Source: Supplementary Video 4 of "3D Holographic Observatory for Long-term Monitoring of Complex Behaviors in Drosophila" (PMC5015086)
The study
The authors build a single-camera digital inline holography system to film groups of freely moving adult Drosophila in a clear acrylic arena (wild-type Canton S females, no drug treatment or fluorescent marker) and compute 3D positions from the interference patterns.

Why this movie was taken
It is a sample sequence of a single fly, used to check how the processing recovers position along the longitudinal direction, that is, depth along the laser beam. Left panel: the recorded hologram, in which the fly is a dark shape surrounded by diffraction fringes. Right panel: the in-focus numerical reconstruction of the same moment, with grey levels inverted so that the fly is bright on black. Brightness reports light blocked or scattered, not a label. The printed clock runs from 0.00 to 5.24 s; the system records at up to 100 frames per second. Recording resolution is about 30 µm per pixel, and the method crops 150 × 150 pixel regions around a fly; no scale bar is shown.

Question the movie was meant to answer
How does the fly's position, posture and appearance change over these seconds, in the raw hologram and in the refocused image?

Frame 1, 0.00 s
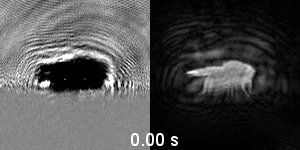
The animal is an adult female *Drosophila*, walking freely in a clear arena. In adult flies generally, muscles in the thorax drive six jointed legs, and neural circuits in the ventral nerve cord coordinate their stepping, often as alternating tripods at higher speeds. Descending signals from the brain start, stop and steer this walking, while sense organs in the legs report load and joint angle. The wings, powered by flight muscle in the same thorax, lie folded over the abdomen when not in use. The recording tests whether the fly's place along the beam can be recovered as she moves and turns, since her silhouette alone gives little depth information.

At this moment the fly appears to be standing or walking on the arena floor, seen nearly side-on. The refocused image shows folded wings tapering out behind the abdomen, a raised thorax and the head at the opposite end, with thin legs reaching down beneath the body. Her opaque body hides internal anatomy, and diffraction merges body and legs into one dark mass in the raw hologram, which ends at the featureless zone that is probably the floor. The folded wings argue against flight, but one frame cannot tell a pause from a step.

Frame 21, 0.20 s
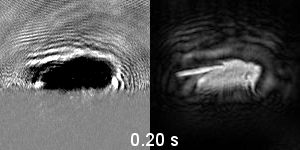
The fly is turning on her feet, swinging her body axis closer to broadside to the beam. From head to wing tip she lengthens smoothly by about a fifth to a quarter in 0.2 s, while her back stays at nearly the same height above the floor. That fits yaw, since a change in magnification would enlarge her in both directions. Her folded wings now stand out as a thin blade above a separate, rounded abdomen, probably because the view is more lateral, although a slight wing lift or abdominal droop could add to this.

She is not advancing. Against the fixed background texture her body slides tail-first by about 0.25 mm, roughly 1 mm/s, so the turn probably includes some backward stepping. The legs beneath her head change position, reaching forward partway through and then drawing back in, so she is stepping rather than pausing. In walking flies generally, turns come from unequal strides on the two sides, driven by asymmetric descending commands to the ventral nerve cord. That is probably happening here, but the merged middle and hind legs hide the stepping pattern, and the silhouette cannot show which way she turns in depth.

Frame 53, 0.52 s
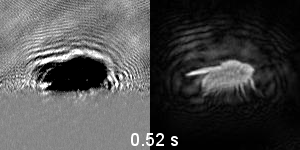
The fly keeps turning on her feet, probably swinging through broadside and out the other side. Her head-to-wing-tip length holds near its maximum until about 0.31 s, then falls by roughly a fifth by 0.52 s, while her back stays at about the same height. A steady yaw would produce this: projected length barely changes near broadside and drops faster beyond it. If the maximum was broadside, she is now some 35–40° off it. Swinging back the way she came would shorten her equally, and the silhouette cannot exclude that.

She goes on drifting tail-first at about 1.3 mm/s, even while broadside. A pivot about one end of her body would move her centre first one way and then the other, so she is probably taking small backward steps as she turns. The legs beneath her head hang nearly straight at 0.47 s, then one reaches forward by 0.52 s, and several now appear separately as the viewing angle and leg positions change. In other fly studies, the descending neuron DNa02 steers by shortening strides on the inside of a turn [PMC12778575]; similar control is likely here. Her wings stay folded, so leg muscles probably power the turn.

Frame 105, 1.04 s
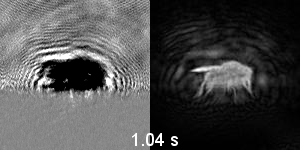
The fly finishes her turn early, stops backing up and then sets off forward. Head-to-wing-tip length falls by about a tenth by 0.61 s, then varies by only a few percent, so if her maximum length was broadside she settles some 40–50° from it. Her tail-first drift ends near 0.6 s, and she then gains speed across the view to roughly 2.5 mm/s by 1.0 s. Steering drive to the two sides has probably become more balanced as forward drive rises, though small or balanced swings could go unnoticed.

A hind leg trails behind the abdomen at 0.66 s, points straight back by 0.68–0.69 s and has left that position within about 0.02 s. The same thing happens at 0.89–0.90 s. Brief, repeated and starting from a trailing position, this looks like lift-off into swing at the end of a push, although a kick or grooming movement cannot be excluded for either one. The front legs also change spread and bend, and hind legs show clearly by 1.04 s. Her folded wings become more level, perhaps from a slight pitch change.

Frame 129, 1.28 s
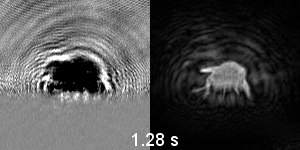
The fly makes a second, shorter turn, ending the roughly steady heading described earlier. From head to wing tip she shortens by about a quarter between 1.04 and 1.20 s, then changes little to 1.28 s, while her back stays at nearly the same height. That fits yaw farther from broadside, to perhaps 55–60° if the earlier maximum was broadside; pitch or a change in magnification fits less well. Her travel across the view falls almost to zero near 1.15 s and picks up again to over 2.5 mm/s by 1.25 s. A heading nearer the beam accounts for part of that drop, but the recovery shows that she also slowed, so she probably came close to pivoting on the spot.

Her legs keep stepping after the turn slows. A front leg reaches well ahead of her head at 1.20 s and is drawn back in by 1.24 s, probably the end of a forward swing and the start of stance. Hind legs point back and leave that position near 1.22 and again near 1.28 s, probably the two sides lifting off in turn. Her wings remain folded, so the legs are still doing the turning.

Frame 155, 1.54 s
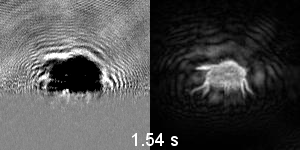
The fly walks forward faster, at about 3.5–4 mm/s across the view, and her heading drifts slowly back toward broadside, partly undoing the last turn. From head to wing tip she lengthens by about a tenth over 0.26 s, while her back stays at nearly the same height. If she was 55–60° off broadside, that is only some 5–10° of yaw, much gentler than the earlier bouts. It is probably a small steering correction or the body swing that accompanies stepping, though a slight wing or pitch adjustment could add to it.

From this oblique view her two hind legs can be told apart, and they lift off in turn: one points back near 1.34, then others near 1.41, 1.49 and 1.54 s, each drawn in within a few hundredths of a second. That is a lift-off every 0.06–0.08 s, so each hind leg probably strides about once in 0.14 s. Left–right alternation of this kind is usual in walking flies. Front legs reach ahead at 1.34, 1.41 and 1.47 s, close to the same rhythm. The middle legs stay hidden beneath her, so a tripod pattern cannot be read.

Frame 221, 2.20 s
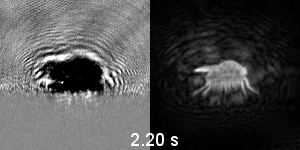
The fly slows and then speeds up again while her heading changes little. Her travel across the view drops to about 1.5 mm/s between 1.65 and 1.9 s and recovers to roughly 4 mm/s by 2.2 s. From head to wing tip she shortens by about 5% by 1.76 s, then lengthens again to end only a few percent longer than at 1.54 s. The slow drift toward broadside has therefore nearly stopped, and the small dip and recovery could be body sway, slight yaw or pitch.

Her legs keep cycling throughout. A hind leg points back at 1.81 and again at 1.98 s; from there lift-offs near 1.98, 2.04, 2.14 and 2.21 s fit the two hind feet alternating, each with a stride of about 0.16–0.17 s. Front legs reach well ahead at 1.61, 1.69, 1.96, 2.13 and 2.20 s. Her back stays at nearly the same height, so the stance legs keep supporting her as others swing. In insects generally, load-sensing campaniform sensilla help time that handover, and probably do so here.

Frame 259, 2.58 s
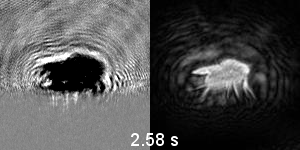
The fly slows, pauses for about a tenth of a second, and then begins another turn. Her travel across the view falls from about 3 mm/s at 2.40 s to under 1 mm/s at 2.45–2.50 s, and from about 2.45 to 2.54 s her legs hold the same stance, all apparently planted. Before that, each hind leg took about 0.2 s per stride and stayed down longer, as in other walking flies, which slow mainly by lengthening stance [PMC6598772].

Towards the end of the pause her rear and wing tips sink slightly, probably a small nose-up tilt over planted feet. Stepping then restarts together with the turn: a front leg reaches ahead at 2.56 s, and at 2.58 s a hind leg points back almost level, probably just lifted into swing. From head to wing tip her length stays within a few percent until 2.52 s, then grows by nearly a tenth by 2.58 s, which fits a quick yaw toward broadside of perhaps 5–10°. The other legs still hold her body up, presumably while leg motor circuits shift the load among them. This late lengthening alone cannot yet separate a new steering bout from body sway.

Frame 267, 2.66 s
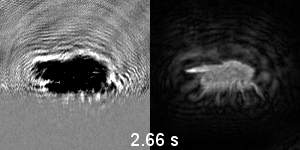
The fly is making a real turn, which confirms that the lengthening at 2.58 s began a steering bout rather than body sway. From head to wing tip she lengthens by about another fifth in 0.08 s, fastest before 2.61 s and then slowing, while her back stays at nearly the same height. That fits a quick yaw toward broadside, perhaps 10–15° if the earlier maximum was broadside. Her folded wings narrow into a thin, nearly level blade, as a more lateral view would produce, though slight pitch may contribute.

Her legs are caught in mid-step. The hind leg that pointed backward is no longer visible there by 2.59 s, supporting the idea that it had entered swing. From 2.62 to 2.65 s a front leg reaches progressively ahead of her head, bent at a joint, and by 2.66 s its tip is lower and drawn slightly back, probably near touchdown. This takes a few hundredths of a second, about the swing time known from other walking flies. Unequal strides probably drive the turn, but overlapping legs hide them.

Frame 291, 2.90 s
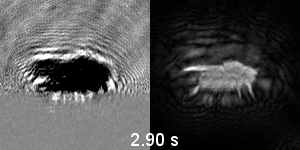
The fly's turn eases off and she comes out of it walking faster. From head to wing tip she lengthens by just under a tenth, almost all of it by 2.78 s, then holds that length within about 1–2%, with her back at nearly the same height. The yaw toward broadside has probably stopped as steering drive to the two sides evened out, although length changes so little near broadside that a slow continuing turn could be hidden. Her travel across the view reaches about 6 mm/s, twice her speed before the pause; a heading closer to broadside explains only part of that, so forward drive has probably risen too.

Her step cycle reads more clearly now. The front leg reaching ahead at 2.66 s steepens by 2.74 s, supporting touchdown and a backward stance stroke. A hind leg trails far back at 2.74 s and has left that position by 2.78 s, probably in swing. A front leg reaches out again at 2.82 s and is drawn back by 2.86 s. If the same front leg made both reaches, her stride lasts about 0.16 s, close to that of her hind legs earlier; if left and right alternated, it is nearer 0.3 s.

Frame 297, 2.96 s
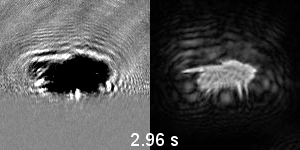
The fly walks on at a steady heading while a hind leg goes from push-off into swing. From head to wing tip her length changes by no more than about 1%, supporting the reading that the turn has ended.

The hind leg angled down and back at 2.90 s points back almost level by 2.92 s and is no longer visible there at 2.93 s, so it has probably lifted off and begun to swing forward. The leading front leg meanwhile steepens steadily beneath her head, as a foot planted on the floor would while the body passes over it. A second leg, rooted farther back, swings forward behind it and comes down close to the front foot at about 2.93 s. It is probably a middle leg, taking load just as the hind leg leaves the floor. Her wing tips sink by 2–3° as the hind leg lifts, with her back at nearly the same height; a slight nose-up pitch from lost rear support is possible.

A hind leg also left its trailing position between 2.74 and 2.78 s. This interval of about 0.15–0.18 s matches the front-leg rhythm, though left and right overlap.

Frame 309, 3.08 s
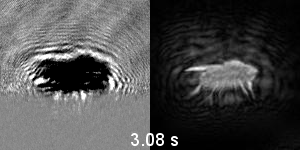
The fly keeps walking straight and takes another full front-leg step. From head to wing tip her length falls from its peak by about 5–7% by 3.02 s and then holds, too little to call a new turn. Of the two legs hanging beneath her head at 2.96 s, the leading one, which had been in stance since about 2.84 s, reaches far ahead by 2.98 s, still bent. It is straighter at 3.00 s and has steepened with its tip drawn back by 3.02 s, probably having landed and begun stance.

The second leg, rooted farther back and down since about 2.93 s, meanwhile slides slowly backward relative to her body, as a loaded foot would, so she keeps support there. It is probably the middle leg. The same front leg therefore seems to have reached at 2.82 and again at 2.98–3.00 s, which favors 0.16 s as one whole stride rather than a beat shared by left and right. At her speed that stride carries her about 1 mm.

A hind leg trails from about 3.02 s, still extended at 3.08 s, probably pushing. Her wings end slightly more level, perhaps because rear support has returned.

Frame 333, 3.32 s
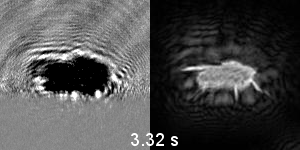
The fly walks on at a near-constant heading, and her front and hind legs keep the same beat. A front leg reaches far ahead at 3.16 s, the front legs gather beneath her head by 3.28 s, and one reaches out again at 3.32 s, extending the 0.16 s rhythm. A hind leg trails far back at 3.08 and again at 3.24 s, leaving that position within about 0.04 s each time, probably to swing. Each front reach follows about half a beat later, so hind and front swings probably overlap. An alternating tripod would do this, as would a back-to-front stepping wave; superimposed left and right legs hide which.

At 3.16 and 3.32 s another leg hangs beneath the thorax, probably bearing weight. Her wing tips dip slightly around 3.16–3.20 s and level again, perhaps body pitch within the stride. She lengthens by only 4–5%, mostly after 3.20 s, perhaps a small yaw toward broadside rather than a clear new turn.

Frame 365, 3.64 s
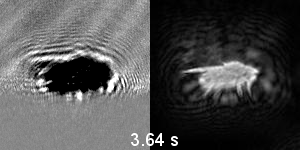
The fly holds her heading but begins to slow down. From head to wing tip her length stays within about 5%, and her back keeps its height, so there is no new turn. Her travel across the view falls from about 5 mm/s at 3.45–3.50 s to near 2 mm/s by 3.65 s. Her front legs repeat the cycle, one reaching ahead at 3.32 and again just before 3.48 s, each time steepening within 0.05 s and then gathering beneath her head. By the same 0.16 s beat a reach was due near 3.64 s, but the front legs still hang steeply, which fits the slowing.

A hind leg lifts off near 3.40 s. A hind leg trails again from 3.48 s, points back almost level at 3.59 s and has left that position by 3.64 s, so the interval between lift-offs has stretched from 0.16 to about 0.19 s. Her wing tips sit a few degrees lower at 3.43–3.48 s, level at 3.53–3.59 s, and dip again once that hind leg has gone. This recurrence, close to the step beat, strengthens the idea that her body pitches as rear support is handed between legs, though slight wing movement could add to it.

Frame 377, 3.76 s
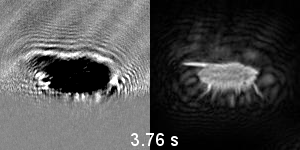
The fly takes her overdue front-leg step and then comes nearly to rest, holding her stance while her rear rises. A front leg hangs steeply until 3.66 s, reaches ahead, bent, at 3.68 s and is straight and angled down by 3.70 s, probably landed. That is about 0.20 s after the last reach, so her stride has lengthened as she slowed. The same leg then keeps nearly the same angle until 3.76 s, whereas earlier front legs steepened within 0.05 s of landing. Her travel across the view has fallen below 0.5 mm/s by then, so her body is no longer passing over that foot.

Her wings swing from sloping a few degrees down behind her to slightly tip-up, roughly 8° in all. Her abdomen rises with them and the hind legs show more clearly below it, while her head stays level and her length is unchanged. This favors nose-down pitch, more than the earlier sway, probably through hind-leg extension or braking; some wing lift could contribute. Whether this is a true halt or only a long stance is not yet clear.

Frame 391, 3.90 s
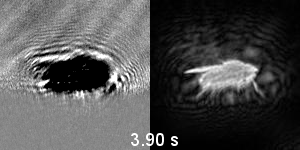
The fly has stopped stepping and now rocks her body back over planted feet, lowering her rear. The front leg that landed near 3.70 s keeps almost the same angle and foot position through 3.90 s, longer than the earlier front-leg beat of 0.16 s, and the other visible legs show no clear swing. This turns the suspected slowing into a brief halt. In other fly studies, some halting neurons stop walking by stiffening leg joints and blocking steps; which pathway acts here is unknown.

After holding still until 3.78 s, she pitches smoothly nose-up by about 10°, reversing the earlier nose-down tilt. Her wings and abdomen sink together while her thorax rises slightly, so this is body pitch more than wing movement. The hind legs shorten beneath her, probably by flexing, with joint and load sensors guiding the postural shift. Her wings stay folded, and the movement is unfinished, so its purpose remains unclear.

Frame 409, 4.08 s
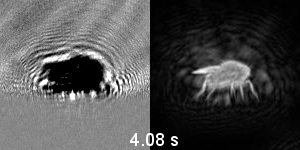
The fly ends her halt with a turn on her feet. She holds still until about 3.93 s, then shortens from head to wing tip by about a fifth by 4.08 s, fastest between 3.93 and 3.99 s and slowing after 4.02 s, while her back keeps its height. That fits yaw away from the long side view. If she was near broadside, she is now some 35° off it, in a direction the silhouette cannot show. Her travel across the view stays near 1–2 mm/s, so she largely turns before walking on.

Her legs restart with the turn. A leg beneath her thorax swings forward from 3.93 s, and a hind leg points back almost level at 3.96 s and has left by 3.99 s, probably swinging. A front leg then reaches far ahead, bent, at 4.02 s and angles down by 4.05 s, probably landed. By 4.08 s at least five legs stand apart beneath her, as the view becomes more oblique.

The halt therefore lasted roughly 0.2 s. The rearward rock before it may have shifted load off her front feet for reorienting. The shorter pause near 2.5 s also ended with a small rearward tilt and a turn, which fits, but two cases cannot show it. Unequal steering drive probably returned as the brake on stepping was released.

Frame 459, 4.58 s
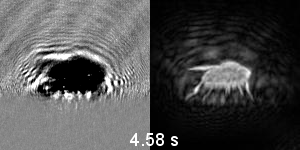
The fly walks off and gains speed, and her legs return to the beat she kept before the halt. Her travel across the view rises from under 2 mm/s at 4.1 s to about 5.5 mm/s by 4.55 s. A hind leg lifts off from its trailing position near 4.13, 4.28 and 4.45 s, and one trails farthest at 4.58 s, an interval of about 0.16 s. Another hind leg points back at 4.20 s between two of these, so left and right probably alternate. Front legs reach ahead near 4.20, 4.35 and 4.50 s, about half a beat after the trailing leg lifts, as in the earlier straight walking. Her leg motor circuits have probably regained the same coordination between segments, although left and right legs still overlap.

The turn is over. Her head-to-wing-tip length dips slightly by 4.16 s, then grows gradually after 4.25 s to end some 6–8% longer than at 4.08 s, while her back height barely changes. That fits a slow drift of perhaps 5–8° back toward broadside, probably a small steering correction. Her wings also look thinner and more level, so slight pitch may contribute.

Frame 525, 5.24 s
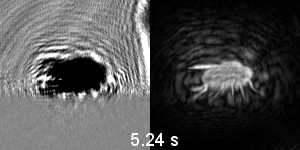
The fly walks on at a nearly steady heading and a brisk, regular beat until the recording ends. A hind leg points back and lifts off near 4.60, 4.73, 4.88, 5.03 and 5.17 s, an interval of about 0.14 s, slightly shorter than before. Front legs reach ahead near 4.67, 4.81, 4.96, 5.11 and 5.25 s at the same interval, each about half a beat after a hind leg lifts. She covers about 5.5–6 mm/s across the view, a little faster than just before, and the shorter stride time goes with that, as in other walking flies, which speed up mainly by shortening stance [PMC6598772]. The refocusing distance also shifts by a few percent, so she is moving along the beam as well as across it.

Head-to-wing-tip length varies by 5% or so either way with no lasting trend, suggesting sway or small steering corrections rather than a turn.

From about 5.2 s a second object's edge enters ahead of and above her in the raw hologram. It holds its place against the background while she advances, so she is walking toward something stationary, perhaps arena hardware; a standing fly cannot be excluded. At 5.24 s it lies about 1.2 mm ahead of her head in this view, and she shows no clear reaction yet.

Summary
The fly walks by coordinating thoracic leg muscles through ventral nerve cord circuits, while descending brain signals start, stop and steer her; this control is known from other work, not visible here. She turns while drifting tail-first about 0.7 mm at 0.00–0.61 s, then sets off forward. She shortens in a second turn at 1.04–1.20 s, nearly pivoting on the spot, and walks on with her two hind legs alternating. She pauses at about 2.45–2.54 s and restarts with a quick turn toward broadside. From 2.78 to 3.5 s she walks nearly straight at 5–6 mm/s across the view, with a stride of about 0.16 s. She then slows and halts near 3.70–3.93 s, tilting nose-down and rocking back over planted feet. She restarts with another turn by 4.08 s and walks on to 5.24 s, with a regular beat that quickens to about 0.14 s. Her wings stay folded, so her legs power these movements and keep her back at nearly constant height.

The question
The movie answers this in good part. Posture and appearance are clear: her refocused silhouette shortens from 0.00 to 1.54 s and is long again at 2.90 s, her wings tilt slightly tip-up in the halt at 3.76 s, and separate legs reach and trail at 1.54 and 5.24 s. The raw hologram shows the broad changes in length but merges body and legs into one dark mass. Position across the view can be read although the view follows her, because she moves against a fixed background texture: about 0.7 mm backward, then about 16 mm forward, taking 30 µm per pixel. For depth, the refocusing distance that turns the hologram into the sharp image falls by about 9% from 0.3 s to the end and stays level during the halt, so she also moves steadily along the beam. No printed depth checks this, it cannot be put in millimetres without the laser wavelength, and her silhouette alone cannot tell turning toward the camera from turning away.

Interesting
First, her stride is about 0.16 s. One front leg followed continuously reaches at 2.82 and again at 2.98 s, and both hind legs seen separately at 1.9–2.2 s stride in about the same time. Hind legs lift about half a beat before front legs reach (3.08–3.32 s and after the halt), which could reflect a tripod or a back-to-front wave. I am fairly sure of the timing but unsure of the gait; tracking all six feet from below would decide.

Second, two of her turns follow a stop. She holds her legs still, tilts nose-up, and restarts stepping as she turns: slightly at 2.45–2.58 s, and by about 10° at 3.78–4.08 s. This may unload the front feet for reorientation. I am fairly sure of the sequence, but its purpose is a guess from two events. Many halts could be compared, with and without turns, including after silencing leg load sensors.

Third, her wing tips dip repeatedly near the step beat (2.90–3.64 s), probably from pitch as hind-leg support is handed over. Confidence is low to moderate, since wing movement could contribute. Tracking thorax, wings and foot contacts separately at full frame rate would test it.

